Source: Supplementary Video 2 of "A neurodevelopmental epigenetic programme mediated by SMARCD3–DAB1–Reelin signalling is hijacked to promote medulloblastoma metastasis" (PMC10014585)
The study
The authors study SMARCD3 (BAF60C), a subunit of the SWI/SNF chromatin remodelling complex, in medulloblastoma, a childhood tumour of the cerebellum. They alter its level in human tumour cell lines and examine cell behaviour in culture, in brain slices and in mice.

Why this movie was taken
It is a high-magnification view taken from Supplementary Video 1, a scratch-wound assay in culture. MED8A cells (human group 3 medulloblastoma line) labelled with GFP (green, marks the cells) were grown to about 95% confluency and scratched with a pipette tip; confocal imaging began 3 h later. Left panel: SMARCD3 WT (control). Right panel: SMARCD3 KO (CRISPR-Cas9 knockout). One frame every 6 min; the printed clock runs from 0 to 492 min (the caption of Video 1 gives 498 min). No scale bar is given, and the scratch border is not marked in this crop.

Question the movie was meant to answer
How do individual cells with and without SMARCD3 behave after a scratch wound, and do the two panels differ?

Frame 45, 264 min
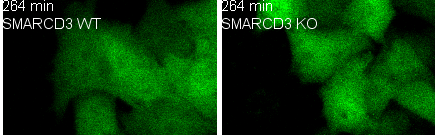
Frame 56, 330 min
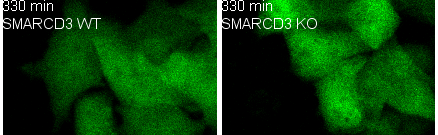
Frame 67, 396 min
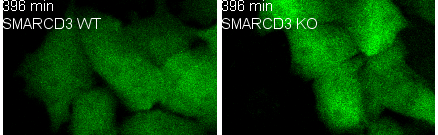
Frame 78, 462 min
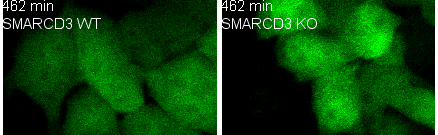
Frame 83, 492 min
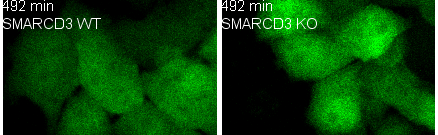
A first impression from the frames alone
Cell contacts open one rank at a time, from the front cell backward. The frames show the front cell lengthening a pointed process (about 306-336 min), its seam with the follower sharpening into a cleft (330-360 min), and the tip blunting while the cleft is widest. The upper cleft closes by about 396 min as the follower elongates. A second cleft then opens one cell farther back, between the follower and the next cell (about 420-462 min). The notes describe each gap but not this order. Inference: tension from the leader may strain and release contacts rank by rank, so a mobilising signal could travel back through the group. Other gaps open deeper in the group at about 306-336 min, so a simple wave is not proven.

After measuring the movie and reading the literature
Gaps behind one leading cell open in turn
In one group of tumour cells moving into a wound, a gap opened behind the front cell and, about 100 minutes later, another opened one cell further back, each because the cell ahead moved off while its neighbour's facing edge stayed put, with no sign of a regular backward-travelling signal.

What cannot be tested comes first. Whether the first gap causes the second needs many leaders, ablation, or a junction or force marker; none is available here. The evidence is 1 ordered pair of openings, in 1 chain of 3 WT cells.

That pair is real. The front cell's tip moves 18 px into the wound between 324 and 336 min. A cleft opens behind it: the brightness dip rises from 0.11 at 336 min to 0.55 at 360 and is 0.06 by 396. A second cleft then opens behind the follower: 0.17 at 408 min, 0.58 at 468. Random lines inside the group reach 0.17 at their 95th percentile. The pulses lie 108 min apart, and kymographs show both. No frame splice or intensity jump explains them.

Edge positions show how each gap opens. From 312 to 348 min the front cell's rear edge moves forward 14 px while the follower's front edge stays within 1 px. The follower's front edge then advances 12 px and narrows the gap. From 408 to 462 min its rear edge moves forward 9 px while the next cell's front edge does not move. So in 2 of 2 gaps the cell ahead moved off. This favours local catching-up. The follower was not visibly dragged as the leader left. Against this reading, optical flow is imprecise and shows the next cell's interior drifting 6 px backward, so its retreat may contribute.

A backward wave is not supported. Of 4 deeper gap sites, 2 opened before the front cleft and only 1 first opened after it. The rear seam was faintly visible at 132-204 min, before the front cleft, and the front seam at 0-72 min. Early rear-seam dips are shallow and mostly below the strict null limit. In Video 1, 48 WT and 46 KO edge blocks show no consistent lag; one WT band pair leans the right way and one the wrong way. This null is weak, because its control detected both events but not their lag. The KO panel also shows transient gaps, so nothing here is WT-specific. Video 3 cannot test ranks.

Cytoplasmic GFP shows missing cytoplasm, not lost adhesion. Methods mention z-stacks, so overlap could be checked in the raw data.

The paper uses these movies for point tracking of speed and directionality. The nearest opened paper, PMC4109844, reports backward waves of stretching and directionality in wounded monolayers, but no gaps. My searches found no paper on successive gap opening and closing. What is left as new is one example in MED8A cells, which I rate minor.

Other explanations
1. Tension-driven, rank-by-rank release or a backward mobilising signal, about 7%. For: 1 ordered pair, leader lunge just before the first cleft. Against: the follower's front edge is not drawn forward while the leader leaves; 2 of 4 deeper sites opened earlier; the rear seam was visible before the front cleft; no consistent lag in Video 1.
2. Chance order of independent openings, about 13%. For: n=1; other gaps come and go, also in the KO panel; sites open in mixed order. Against: the same follower closes the first gap and opens the second.
3. Overlap or focus only, about 5% for the late clefts; plausible for the earlier loss of both seams. For: bright cells merge before separating; Methods say z-stacks were acquired, but whether the movie is a slice or a projection is not stated in the passages read. Against: late clefts reach maximum dips of 0.85 and 0.81 and form enclosed dark holes.

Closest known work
Nearest opened: PMC4109844 (passages). Tumour and epithelial wound monolayers show backward waves of acceleration and stretching under HGF/SF, a directionality wave about an hour later, and clusters that disintegrate near the front. Same: front-to-back order and a delay of about an hour. Differs: population velocity fields, not gaps. Left as new: one sequence of a gap opening, closing and being followed by a gap one cell back in MED8A cells.
PMC12377714 (opened): leader-to-follower ERK/Ras pulses in MDCK; no gaps.
PMC12410839 (opened): cancer cells rupturing from an invading strand, mostly single cells; simulations stop at the first dissociation and exclude reattachment.
PMC8080134 (opened): medulloblastoma aggregates migrating collectively in 3D; no contact dynamics in the passages read.
PMC5990758 and PMC6110746: not opened, abstract openings only: backward velocity waves; followers that pull on future leaders.

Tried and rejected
Population test, Video 1: dark-gap signal in four 18-px bands behind both wound edges, 48 WT and 46 KO blocks. WT band pair 1: -0.02 at +90 to +120 min, asymmetry -0.091 +/- 0.036 (wrong direction). WT pair 2: -0.01 to 0.00. WT pair 3: 0.12 at +90 min (shuffle 95th percentile 0.07), in favour, but isolated among many lags and pairs. KO asymmetries are small and positive (0.044-0.062), so any hint is not WT-specific.
Positive control: both known events remain visible at Video 1 scale (front box peaks near 354 min; rear box rises from 11 to 34, x1000). But fixed boxes did not recover the 108-min lag (0.35, against 0.66 at +162 and 0.86 at -162 min), so the null is weak.
Edge test, run after the first draft: supports forward movement of the cell ahead in 2 of 2 gaps. Optical flow agrees in direction for the leader (-18 px) and follower (-19, -17 px) but disagrees in size, and the next cell's interior drifts -8 px in 318-390 min and +6 px in 390-492 min.
Stage drift in Video 1 at most 0.2 px per step.
WT crop not found in Video 1; KO crop matched at 0.93-0.95. Blue outline or display gain may explain this; no claim about provenance.

